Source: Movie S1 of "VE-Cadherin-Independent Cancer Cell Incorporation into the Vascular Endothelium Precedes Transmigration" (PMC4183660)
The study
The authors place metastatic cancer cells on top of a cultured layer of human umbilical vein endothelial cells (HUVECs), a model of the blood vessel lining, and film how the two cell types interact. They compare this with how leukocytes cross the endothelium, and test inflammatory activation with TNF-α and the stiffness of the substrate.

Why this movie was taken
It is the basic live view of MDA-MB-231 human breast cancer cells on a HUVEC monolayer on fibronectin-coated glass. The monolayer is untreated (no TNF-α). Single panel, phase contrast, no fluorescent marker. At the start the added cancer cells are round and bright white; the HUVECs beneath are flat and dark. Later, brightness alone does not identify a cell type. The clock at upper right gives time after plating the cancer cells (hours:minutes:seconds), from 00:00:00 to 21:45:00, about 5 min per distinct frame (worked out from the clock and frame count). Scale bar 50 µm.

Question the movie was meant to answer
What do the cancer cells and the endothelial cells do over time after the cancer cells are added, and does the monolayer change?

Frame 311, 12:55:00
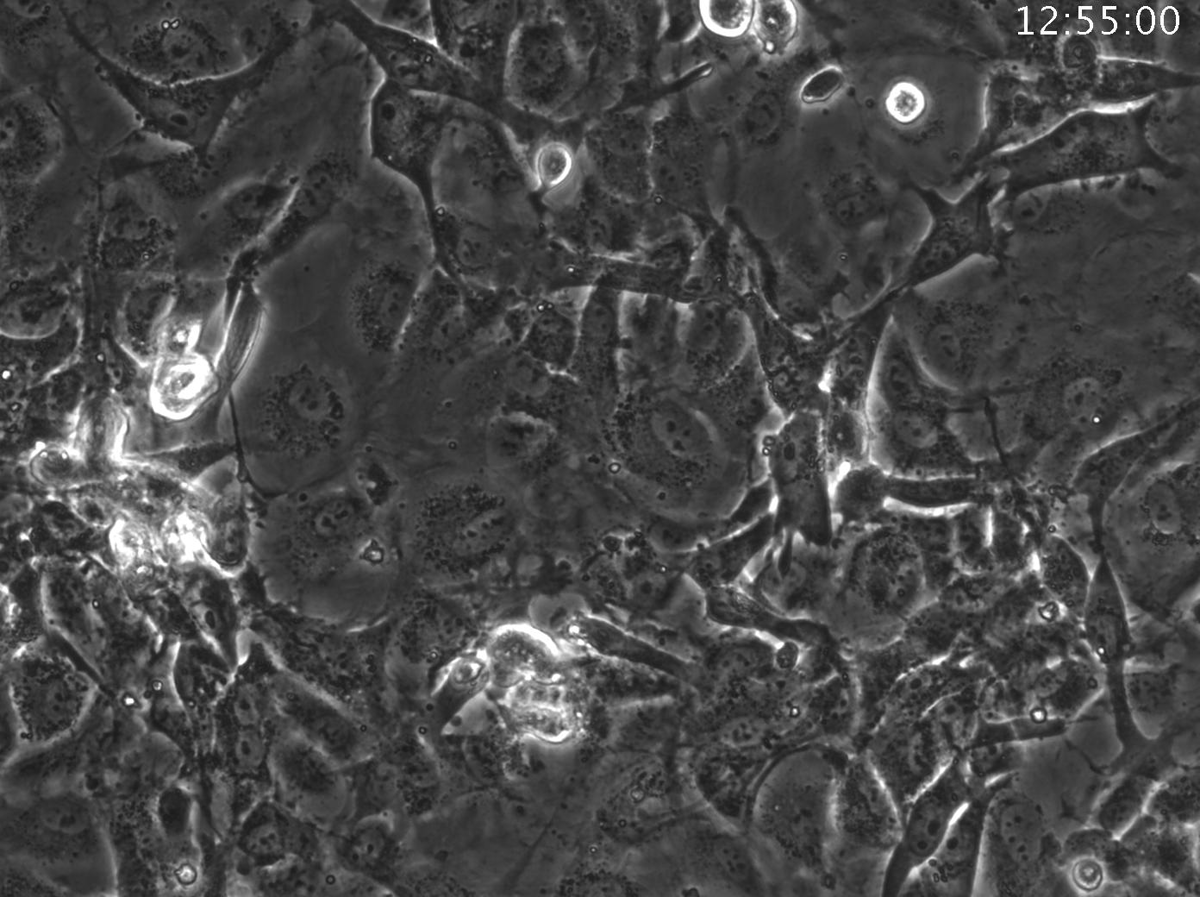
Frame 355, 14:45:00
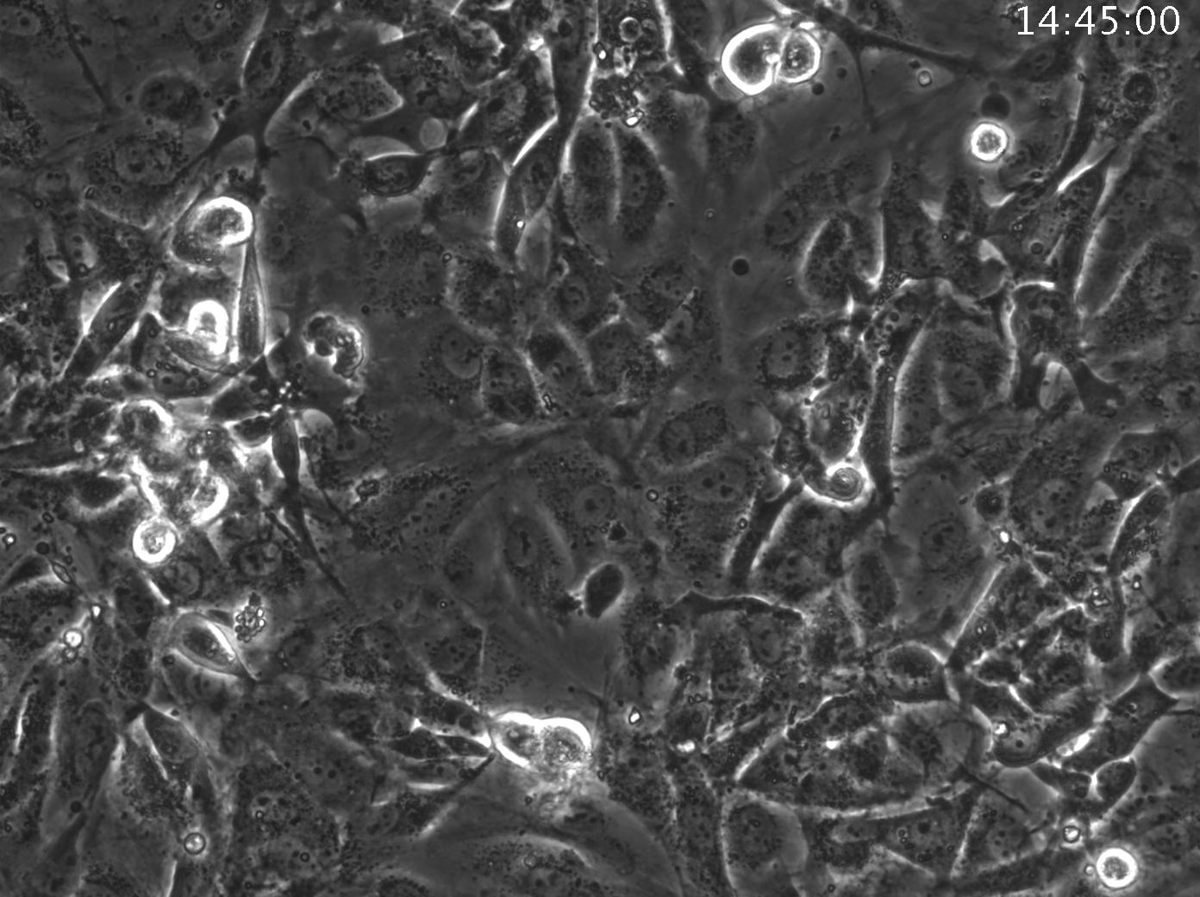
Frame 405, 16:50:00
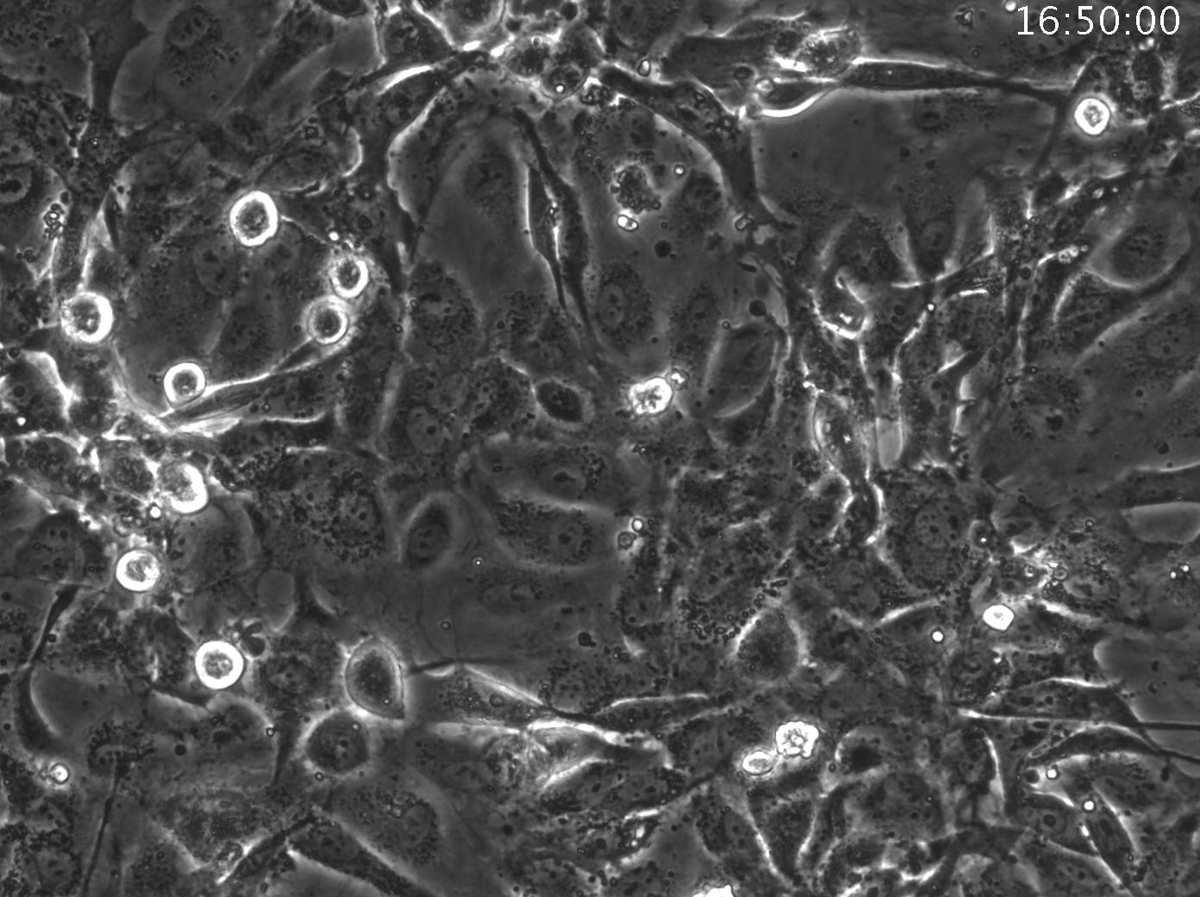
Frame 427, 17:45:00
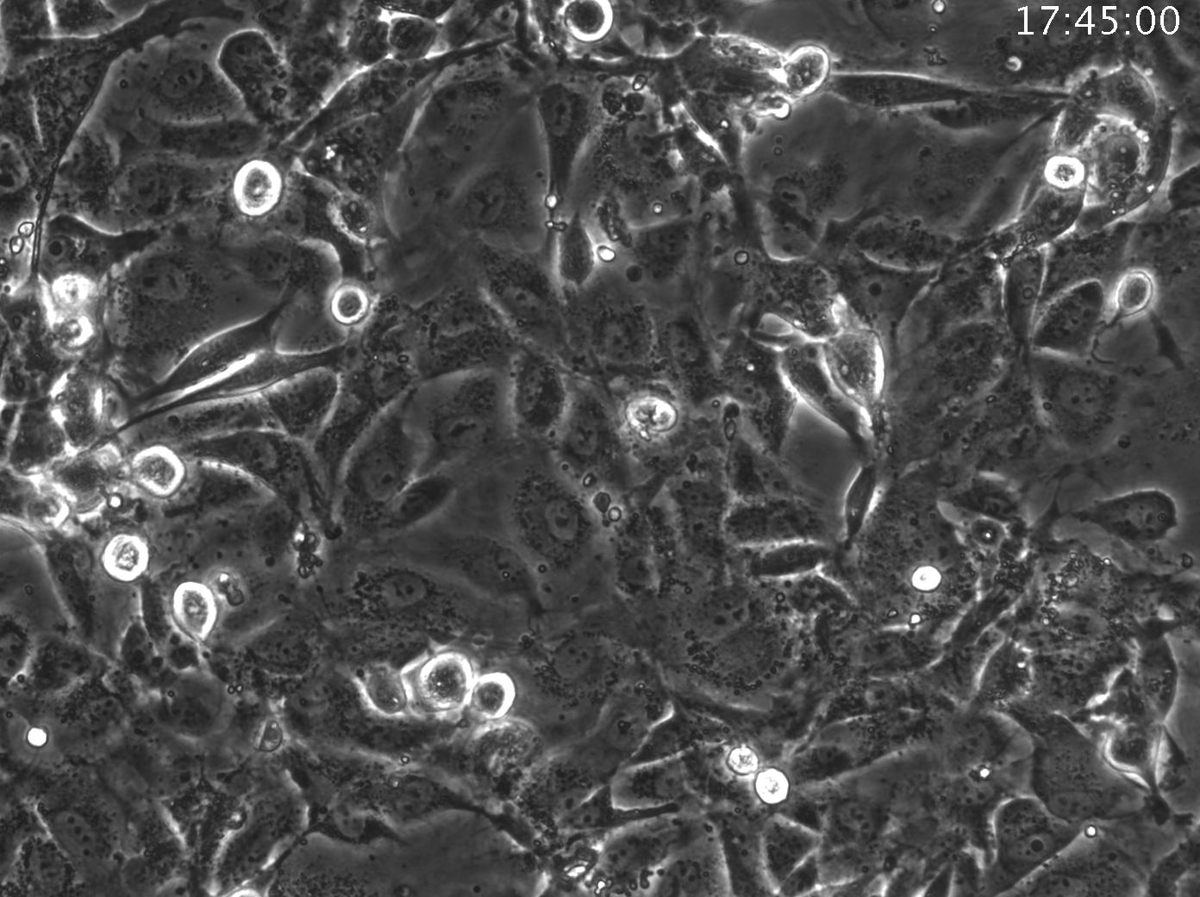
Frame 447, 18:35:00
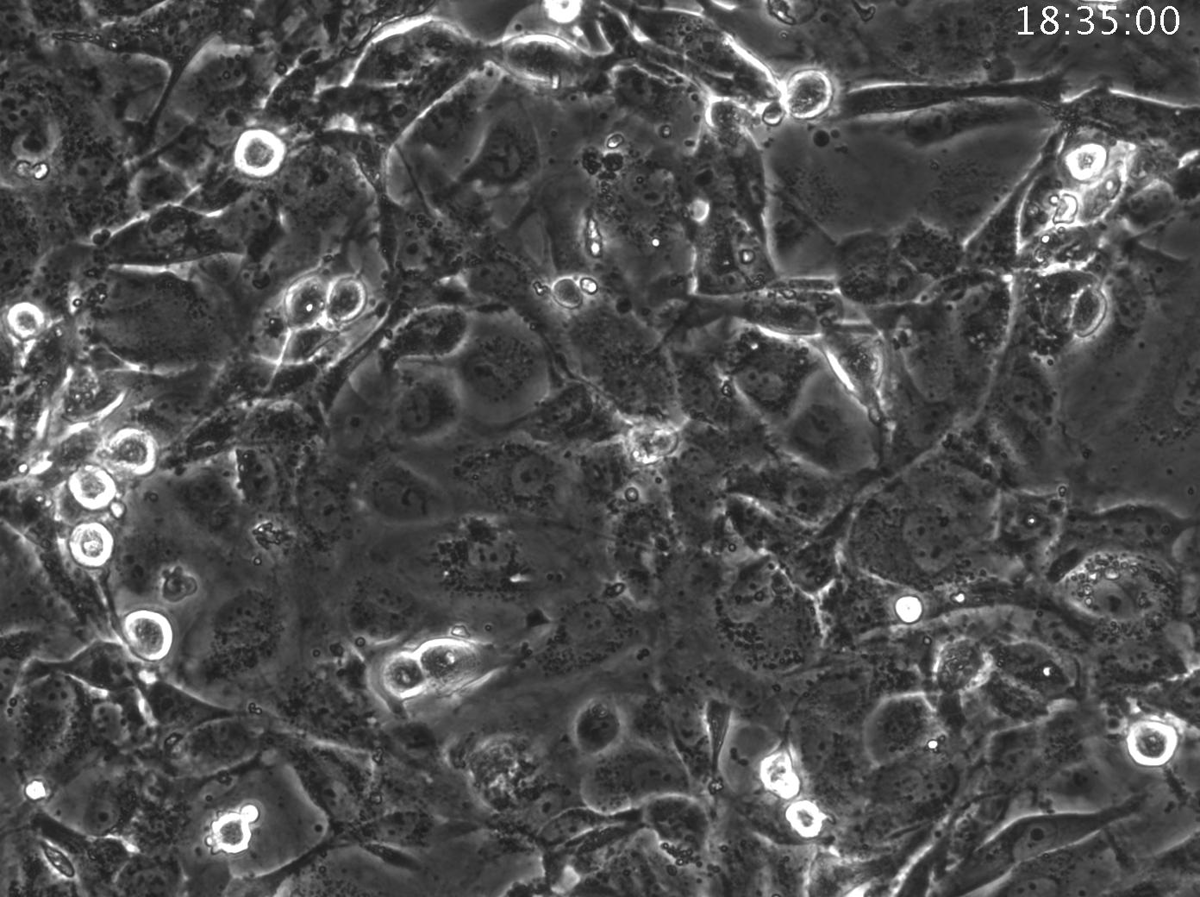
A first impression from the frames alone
A touching pair spreads and rounds repeatedly, with both members changing together. Seen: the pair is ragged or flat at 10:32-13:02, two compact lobes by 14:07-15:30, ragged then streaked at 16:07-16:50, round by 17:17, streaked again about 18:17, lobed at 18:35, wedge-shaped at 20:05 and two smooth spheres at 21:45. Both lobes usually switch together, unlike other pairs in which one partner spreads alone. Inference: they may share cytoplasm or cortex, since a dumbbell shape without separation was noted here at about 6:10; failed cytokinesis, cell fusion or a cell-in-cell pair would couple them. Otherwise one cell's contraction may peel both off, or both may respond to the same sheet movement. Repeated cycles suggest a threshold between cortical tension and adhesion rather than a single failed attachment. Identity continuity is fairly good after 14:07 but weak earlier, and a neighbour divides beside the pair at 17:30.

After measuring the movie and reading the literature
Two touching cells flatten and re-round, often separately
In one pair of cells lying on a blood-vessel cell layer, each cell flattened and balled up again more than once in about eight hours, but in only one of five flattening episodes did the two cells change in step.

What could not be tested comes first: there are no labels, so the type of each cell, continuity of their contents, and the cause of rounding are unknown. One pair in one movie was tracked.

The first reader saw a touching pair below the centre spread and round repeatedly, "both lobes usually together", and suggested shared cytoplasm or cortex. Repeated shape change is real. Usual togetherness is not, and broadly shared contents are very unlikely.

Before about 13:10-13:40 there is no single pair: the site holds a blebbing sphere with a condensed cell, then a ragged clump of at least four bodies. After that two cells can be told apart, A granular and B smooth. They were already neighbours 18-22 um apart at first sight, so they could be sisters. B's identity is least secure at 398-406, where it flattens over a corpse and reappears as a lens-shaped cell.

There are five flattening episodes. In three only one cell opens: B at 335-345, B partly at 481-499 and A slightly at 508-511. In one, at 384-416, A flattens first, both are flat with centres 51 um apart at 411, and B rounds 5-10 min before A, as two closed rims. In one, at 437-449, they change in step. Clear full flattening is rarer: once for A and twice for B.

The numbers do not all favour independence. A bright-rim score gives r=-0.83 and -0.08 in two windows but 0.92 in the in-step episode, and 0.36 over 347-523. States agree 77% of the time against 67% by chance, mostly because both are round. The circular-shift p is 0.034 on the strict score and 0.12-0.21 on the simple one. Weak mechanical coupling is therefore open. A pointed contact with a faint strand at 409-420 means that a thin bridge is also open.

The best reading is two separate, weakly attached cells gaining and losing footing at a disturbed site, sometimes affecting each other. The cause is inferred: partial loss of adhesion is known to trigger contractile rounding (PMC10165398). Other cells here seem to re-round too, but were not tracked.

The paper shows one member of a touching pair spreading alone (Fig 1B) and reports endothelial cells detaching and rounding (Fig 2). Its count of incorporation "at any time" cannot show reversals. Figs 4-6 and S1-S4 were not opened. Uveal melanoma cells are known to round after intercalating (PMC4266671). What remains is repetition in one unlabelled pair, a modest observation.

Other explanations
1. Shared cytoplasm through a broad connection, failed cytokinesis or fusion (about 3%): for, dumbbell outlines at 369-375 and 451-455; against, separation to 51 um with independent states, and separate rims. A thin bridge between otherwise separate cells (about 10%): for, a pointed contact at 409-420 with a faint strand and no known origin for B; it cannot be excluded in phase contrast. They may be sister cells: they were already 18-22 um apart at 317-327 and their lineage was not traced.
2. Cell-in-cell (about 2%): lobes lie side by side and swap positions.
3. One cell's contraction peels the other (about 35% for at least one episode): for, B then A at 413-417 and episode 3; against, episodes 1, 4, 5 and A flattening without B at 388-398. Compatible with the best explanation.
4. Shared response to sheet movement (about 30% as a contributor): sheet motion was not measured; opposite states argue against it as the only cause.
5. Mitotic rounding of A or B (about 5%): the neighbour divides at 421-423, A and B do not.
6. Replacement of B by another cell at 398-406: about 15%. If so, B's history splits in two, but the later episodes still stand.
7. Imaging artefact (under 3%).

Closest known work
Nearest opened: PMC4266671 (passages) - uveal melanoma cells intercalate, flatten, and after an extended time round up and migrate underneath. Same: spread then round. Differs: within the time described essentially none reversed back out; no repeated cycles. Left as new: only the repetition in one unlabelled pair.
PMC10165398 (opened, passages): partial de-adhesion drives ROCK-dependent interphase rounding; cells can respread. Differs: enzyme/EDTA-induced, no endothelium.
PMC8199973 (opened, passages): breast cancer cells incorporate into HUVEC at variable times and speeds; no reversal found in those passages.
PMC7985374 (opened, passages): MDA-MB-231 sister doublets in confinement; no spread/round cycles in those passages.
PMC10605101 (opened, passages): melanoma intercalation in brain endothelium; no reversal found.
PMC8198754, PMC6433661: search results only.

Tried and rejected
Tracing the pair to 10:32 (different, larger cluster). Broad shared cytoplasm and cell-in-cell (separation, opposite states). A common period (none). A lag from cross-correlation: -2 to -3 frames, r only 0.27-0.32. Repeated or spliced frames (none). Simple rim fraction as sole measure (misses lens-shaped cells). Earlier wording that A and B came from separate places was withdrawn: they were already 18-22 um apart at 317-327 and B's origin was not traced. Round-cell count (31-46 in the first hour, 1-5 at 11-16 h, 8-13 at 17-21 h) is unvalidated and cannot tell cell types apart. Other cells that seem to re-round were seen at 8-frame spacing and not tracked. Movie S2: unsuitable control.

